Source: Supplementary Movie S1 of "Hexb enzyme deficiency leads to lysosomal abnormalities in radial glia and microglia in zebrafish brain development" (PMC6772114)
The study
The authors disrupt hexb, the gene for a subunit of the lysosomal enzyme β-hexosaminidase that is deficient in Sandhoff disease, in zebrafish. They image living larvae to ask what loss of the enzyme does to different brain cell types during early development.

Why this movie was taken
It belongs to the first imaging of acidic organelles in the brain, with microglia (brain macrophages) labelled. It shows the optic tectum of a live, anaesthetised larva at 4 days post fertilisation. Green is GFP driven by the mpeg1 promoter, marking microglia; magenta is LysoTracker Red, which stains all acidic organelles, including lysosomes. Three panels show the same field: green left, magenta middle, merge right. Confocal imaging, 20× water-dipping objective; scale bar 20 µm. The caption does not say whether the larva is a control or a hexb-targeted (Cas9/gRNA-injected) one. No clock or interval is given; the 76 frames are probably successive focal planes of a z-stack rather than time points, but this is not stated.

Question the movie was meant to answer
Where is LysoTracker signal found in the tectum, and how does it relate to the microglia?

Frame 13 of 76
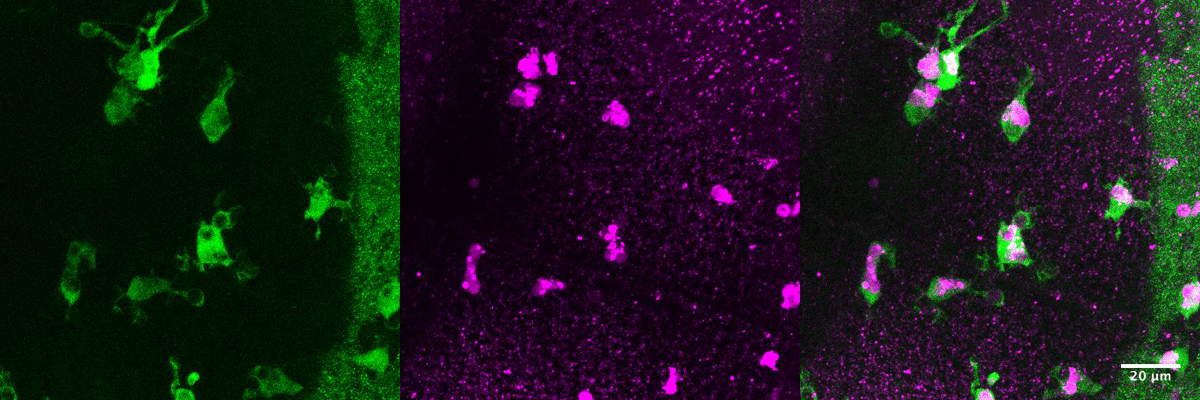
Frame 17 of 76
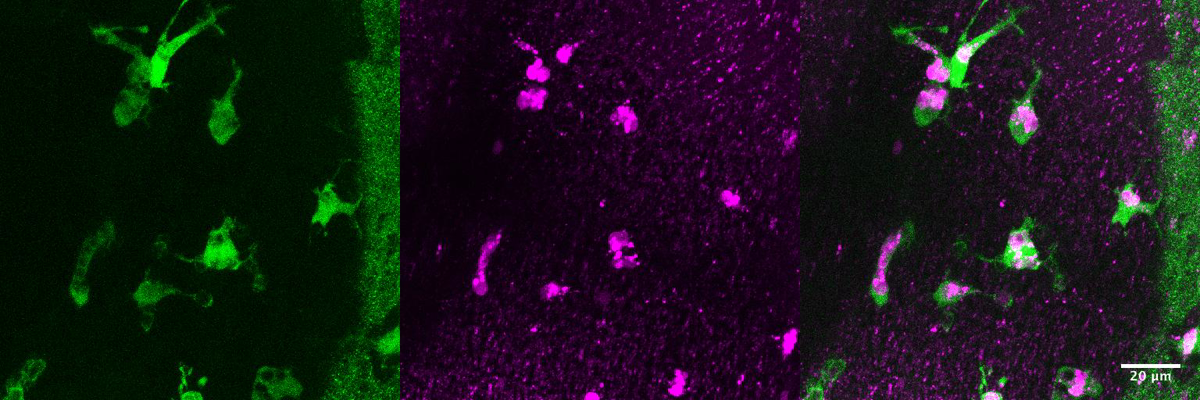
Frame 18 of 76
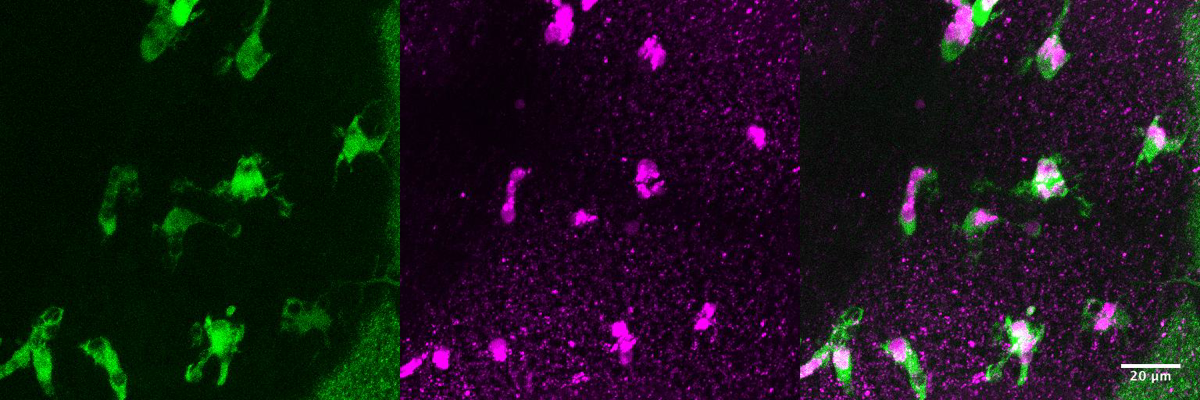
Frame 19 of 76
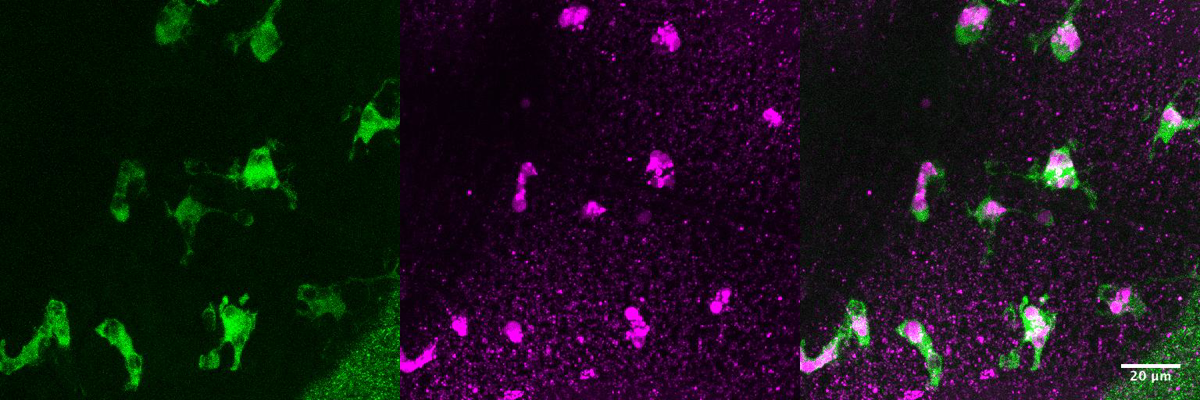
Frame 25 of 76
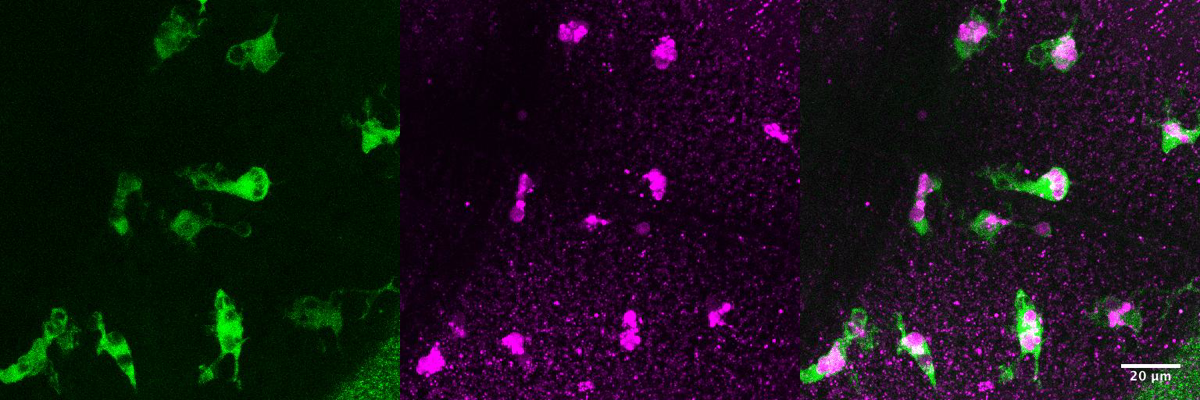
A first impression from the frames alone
A phagosome acidifies far from the soma before it is retrieved. Seen: the pocket starts LysoTracker-poor and brightens progressively at an almost constant distance. It covers most of the way to the soma cluster only around frames 48-52. The neighbouring tissue signal stays level, so focus or staining drift is unlikely. Known: my notes cite other tectal recordings in which Lamp1 lysosomes stayed mostly in the soma. Inference: local proton pumping or endosome delivery begins maturation remotely, and acidity may even license retrieval.

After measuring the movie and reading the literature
Microglia acidify a meal before reeling it in
In two of five engulfed objects followed in live zebrafish brains, a microglial cell held the object on a thin arm about 20 µm from its cell body, the object took up an acid-seeking dye there, and only later was it pulled in.

First, what could not be tested: the movies offer no single planes, no pH-calibrated probe, no lysosome or pump marker, and for S1 no interval or genotype. A test for lysosomes in the neck came out partly against local pumping. What follows is therefore a statement about where and when, not how.

Microglia in the larval tectum often eat dying neurons at the tip of a long arm and haul them to the cell body. The nearest study (PMC9674339) finds early endosomes entering the arm, while lysosomes mostly stay in the body and fuse after arrival.

In S1, a time series, a dim microglial cell holds a GFP-ringed, LysoTracker-dark sphere, 4-5 µm across, on a thin neck. From frame 7-8 its dye signal climbs almost linearly from 29 to 179 grey levels by frame 49, while it stays 16-20 µm from the soma centroid, 11-17 µm from the nearest soma dye. At frames 48-52 it moves in and docks. Local background is flat, the GFP rim fades, and size is constant from frame 20, so focus and staining drift are poor explanations.

Five pockets were followed by hand. Two show the sequence: this one, and a control-fish pocket in S4 that brightens from 31 to 131 in 20 min at 20-22 µm and reaches the soma by 40 min. One is partial (hexb-/-, in a broad lobe). Two go against generality: one acidifies only on approach, and one in S1 stays dark for 33 frames, perhaps an aborted cup.

The source of acid is open. Close to the S1 pocket, dye in the neck exceeds all matched control paths in only 3 of 40 frames, but nearer the soma it does so in 13 of 40, including frames 9-12, at onset. In S4, dye-positive puncta fill the arm in 6 of 6 frames just before and as the pocket brightens, still detectable at S1 pixel size. So lysosome delivery is as likely as local pumping in S1 and favoured in S4. If those puncta are lysosomes, they strain the published picture in one control cell.

That acidity licenses retrieval is not supported: the S4 control pocket waited about 14 min after its peak.

The source paper cites S1 for speckles outside microglia and S4 for normal phagocytosis; none of its four figures shows this sequence. What is left as new is a dye time course at fixed distance before retrieval, in two pockets. Deciding the mechanism needs pH-sensing cargo with Rab5, Rab7 and Lamp1 reporters in single planes.

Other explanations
1. Depth shift or focus: opposed by the falling GFP rim, near-constant LT size from f20 and flat local background. No single planes, so about 4%.
2. Staining drift: dye washed out, local background flat, D dark. About 2%.
3. Pocket touches soma lysosomes above or below the projection: the reader's own refutation test, cannot be run without planes. Opposed by a stretch beside the pocket with rarely any LT excess. About 5%.
4. Cargo itself is acidic or binds the dye, in an open cup: no pH probe; GFP rim thins as LT rises. Later movement with the microglial arm argues for enclosure. About 8%.
5. Lysosome fusion at the branch tip: compatible with the observation but replaces 'local pumping'. About 50% for S1, favoured in S4.
6. Effect of hexb loss: S1 genotype unknown; 1 control pocket does the same, so loss is not required. An effect on rate is untestable.

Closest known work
Nearest: PMC9674339 (Möller 2022, eLife; opened by keyword). Same: zebrafish microglia, about 70% of engulfments at tips of branches averaging 20 µm, phagosome carried to the soma; Rab5 endosomes enter branches and reach phagosomes in about 5 min; aborted cups. Differs: reports Lamp1 lysosomes mostly stay in the soma and fuse after arrival (about 10 min); no acidity measured in the passages read. LEFT AS NEW: an acid-dye time course at fixed distance before retrieval, in 2 of 5 pockets, and LT puncta in the arm of one control cell. Early maturation in the branch is already implied by the Rab5 result.
PMC9744438 (commentary; opened): same content.
PMC13250125 (opened by keyword): about 5 µm phagosomes retracted to the body, aborted cups; no remote acidification found in passages read.
PMC4553390 (opened by keyword): spinal engulfment; no acidity timing found.
PMC9512794, PMC4752818 (not opened, abstracts): maturation coupled to phagosome transport. PMC2699028 (not opened): acidification and lysosome fusion measured separately in epithelial cells.

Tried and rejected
Z-stack reading: rejected. Depth shift, staining drift, shrinkage: not supported. 'No LT in the neck before retrieval', my first reading of the kymograph, was withdrawn after the matched-path test: 8 of 40 frames exceed all controls for the whole neck, 13 of 40 near the soma and 3 of 40 near the pocket. Of the three, f22 (93 against 47) used a hand-set centre and f8 and f17 exceed by 5 and 2 grey levels. Sensitivity: the same test finds LT in the S4 arm in 6 of 6 early frames at S1 sampling, but S1 control paths often reach 50-170, so a punctum as dim as some S4 ones (40-57) would be missed. Licensing: not supported. Tests needed but impossible here: single planes, ratiometric pH, V-ATPase block, Lamp1/Rab reporters, S1 interval and genotype. Ten searches found no report of remote acidification; closed-access papers were not readable.

